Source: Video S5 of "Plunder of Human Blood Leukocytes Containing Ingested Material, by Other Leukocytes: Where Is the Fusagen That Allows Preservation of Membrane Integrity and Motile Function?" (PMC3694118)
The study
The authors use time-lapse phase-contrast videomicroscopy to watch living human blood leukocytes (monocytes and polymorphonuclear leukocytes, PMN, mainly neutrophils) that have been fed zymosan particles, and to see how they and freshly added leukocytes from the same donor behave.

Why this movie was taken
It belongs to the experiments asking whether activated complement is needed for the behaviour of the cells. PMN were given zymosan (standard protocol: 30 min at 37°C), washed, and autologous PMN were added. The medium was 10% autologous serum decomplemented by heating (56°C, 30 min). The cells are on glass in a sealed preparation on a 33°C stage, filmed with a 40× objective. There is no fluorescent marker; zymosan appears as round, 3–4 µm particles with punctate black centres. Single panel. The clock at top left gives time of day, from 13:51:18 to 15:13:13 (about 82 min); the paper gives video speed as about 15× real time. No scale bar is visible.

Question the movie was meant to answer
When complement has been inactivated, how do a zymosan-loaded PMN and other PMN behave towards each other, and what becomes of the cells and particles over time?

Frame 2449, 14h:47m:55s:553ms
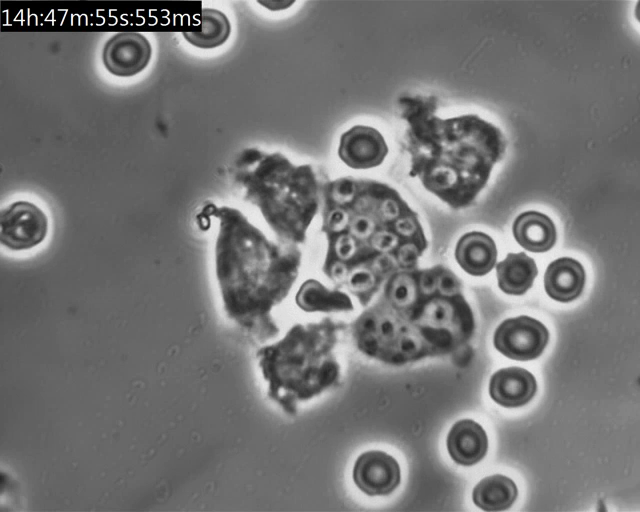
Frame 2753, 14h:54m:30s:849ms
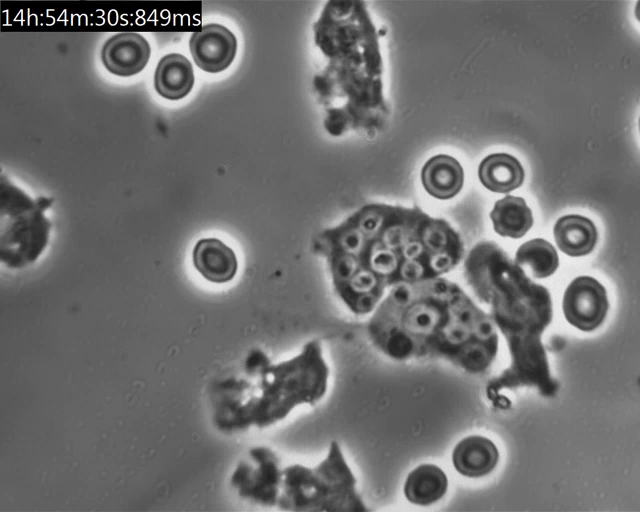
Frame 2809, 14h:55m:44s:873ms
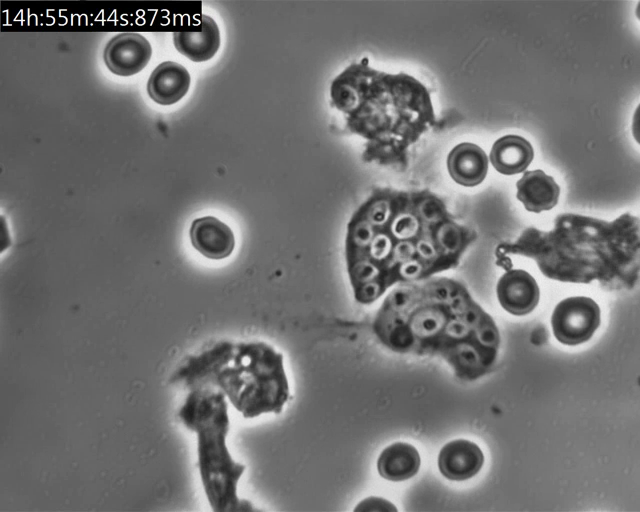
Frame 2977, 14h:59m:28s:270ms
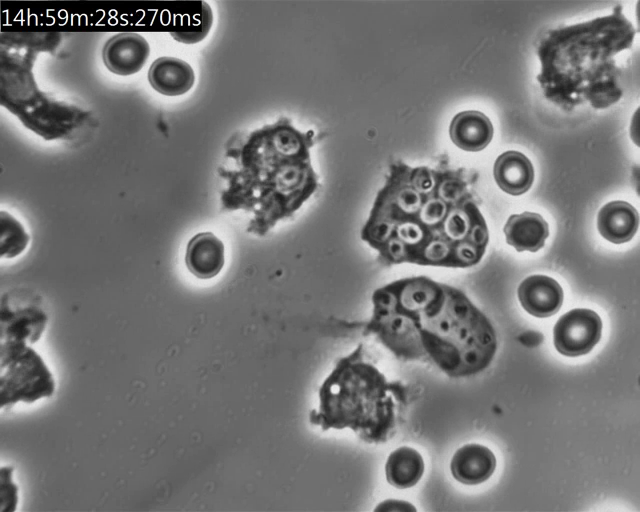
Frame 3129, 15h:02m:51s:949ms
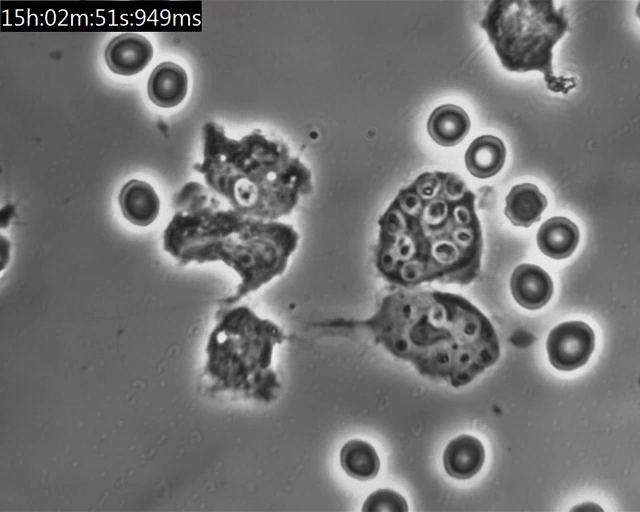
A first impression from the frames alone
The same two cells meet again repeatedly, but no further transfer is seen. After parting at 14:33:40 the pair touch again at about 14:47-14:57, around 15:02 and at 15:06. They keep a sharp border, and the counts stay near eleven and nine. At 15:06:36 the donor pushes a particle-bearing lobe against the newcomer and then draws it back, apparently still holding the particle. In the first contact the border was broad and granular, and particles crossed it. This pair is therefore a partial internal control: contact plus available cargo does not seem sufficient. Inference: transfer may need a special junction, an unloaded recipient, or a donor state that has since been lost.

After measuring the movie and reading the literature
White cells meet again but swap no more
After one white blood cell has taken eleven yeast particles from another, this one pair touches again with no large particle seen to change hands, but whether that absence is unusual depends on how much of the later touching counts as close contact.

One neutrophil takes eleven zymosan particles from another over about half an hour, and the two part. The first reader noted that they meet again without further transfer, and took the pair as a partial control showing that contact plus cargo is not sufficient.

What could not be shown comes first. This is one pair. Automated particle tracking failed three times. No movie opened contains a second pair that parts and meets again, and phase contrast cannot tell touching from fusion.

The meetings are real: broad apposition at about 14:47:50-14:55:50, a point touch near 15:02 and a lobed contact at about 15:05:40-15:07. The newcomer shows eleven large rings in 14 of 14 frames counted, and no large particle is seen to cross in 35 consecutive kept frames. The donor's lobe presses a particle on the newcomer and is withdrawn with it. Two details were wrong. The halo between the cells is lost over much of the border for 1.67 minutes, so the border is not always sharp. The donor's 'nine' is unreliable, because it holds small bodies below clean resolution.

Is the silence unusual? Entries in the first contact were bursty, with pauses of about 4.7 and 3.6 minutes. At that contact's rate, no entry would be expected with probability 0.53 for the haloless period, 0.25 for 3.7 minutes of close contact, but 0.045 for 8.1 and 0.016 for all 10.8 minutes; resampling is harsher on the longer times. Chance alone therefore suffices only under strict limits, which I set after seeing the movie. Later borders are brighter on average, suggesting looser contact, yet 11 of 14 later frames overlap the first contact and one productive-phase frame is as bright.

Other contacts also pass without transfer: unladen neutrophils touch the donor in four episodes with none seen to gain zymosan, and the two other movies opened each hold one such contact. An empty recipient is not required, since this newcomer went from eight to eleven while loaded and N1 in Video S4 took from a second donor.

The source paper omits the re-contacts, but reports seven negative experiments of ten and proposes transient fusion in Figure 6. Cryptococcus transfer likewise began long after contact. The ordinary reading, that transfer needs an intermittent close engagement, is the best supported at about 55%; a lasting change in the pair is untested.

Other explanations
1. The recipient must be unloaded (about 5%). Against: this newcomer went on from 8 to 11 while loaded; in S4 N1, already carrying particles from N2, took two more from N3. Being unladen is also not sufficient: PMN without visible zymosan touch the donor at about 2465-2500, 2591-2647, 3368-3389 and 3473 and none is seen to leave with any (0 of 4 episodes; a check, sparse frames).
2. The recipient is full at 11 (about 12%). For: the count stops there. Against: the donor PMN held 24. Capacity of this cell untested.
3. A lasting change in donor, cargo or pair (about 18%, including the novel case below). For: with generous contact limits the silence is unusual; the donor becomes flat and pale with small dark-core bodies and a trailing strand. Against: no marker of state; it is motile.
4. Hidden balanced exchange (about 5% for large particles; not excluded for small bodies). Against: continuous ring pattern at about 9 s spacing in the closest periods.
5. Artefact (about 5%). Stage moves at 2451 and 3242 and focus changes; counts readable on both sides.

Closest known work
Nearest opened: PMC3694118 (source; full text): same movie, transfer and negative experiments, and a transient-fusion hypothesis. Left as new: only that this pair re-contacts after separation with no large particle seen to cross.
PMC1976318 (opened, passages): Cryptococcus transfer between macrophages, 4 in 177 human macrophages; in its Figure 1 the recipient contacts the yeast compartment at 85 min and transfer begins at about 160 min and takes seven minutes. Same: contact without immediate transfer. Differs: live yeast, macrophages, contact before rather than after transfer.
PMC6746390 (opened, passages): live neutrophil to macrophage shuttling of conidia and zymosan through a focal tether. Differs: recipients by definition previously unladen macrophages; no repeat contacts of one pair in the passages read.
PMC4786427 (opened, passages): contact-dependent transfer of bacteria and beads between macrophages linked to trogocytosis; no re-contact test in the passages read.
PMC9302974 (not opened; search abstract only): dragotcytosis.

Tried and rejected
Automated tracking of 11 particles: failed three times, not used. Border brightness as a classifier: average difference but 11 of 14 later frames overlap and a first-contact frame scores 0.83. Donor count as a second ledger: small bodies unresolved. 'Recipient must be unloaded': against it, checks. New small dot as a late transfer: unidentified. My first statement that the silence is explained by chance: narrowed, since it holds only for strict contact limits. Tests that could not be run here: transfer per minute across many re-contacting pairs, membrane continuity, donor small-body tracking.

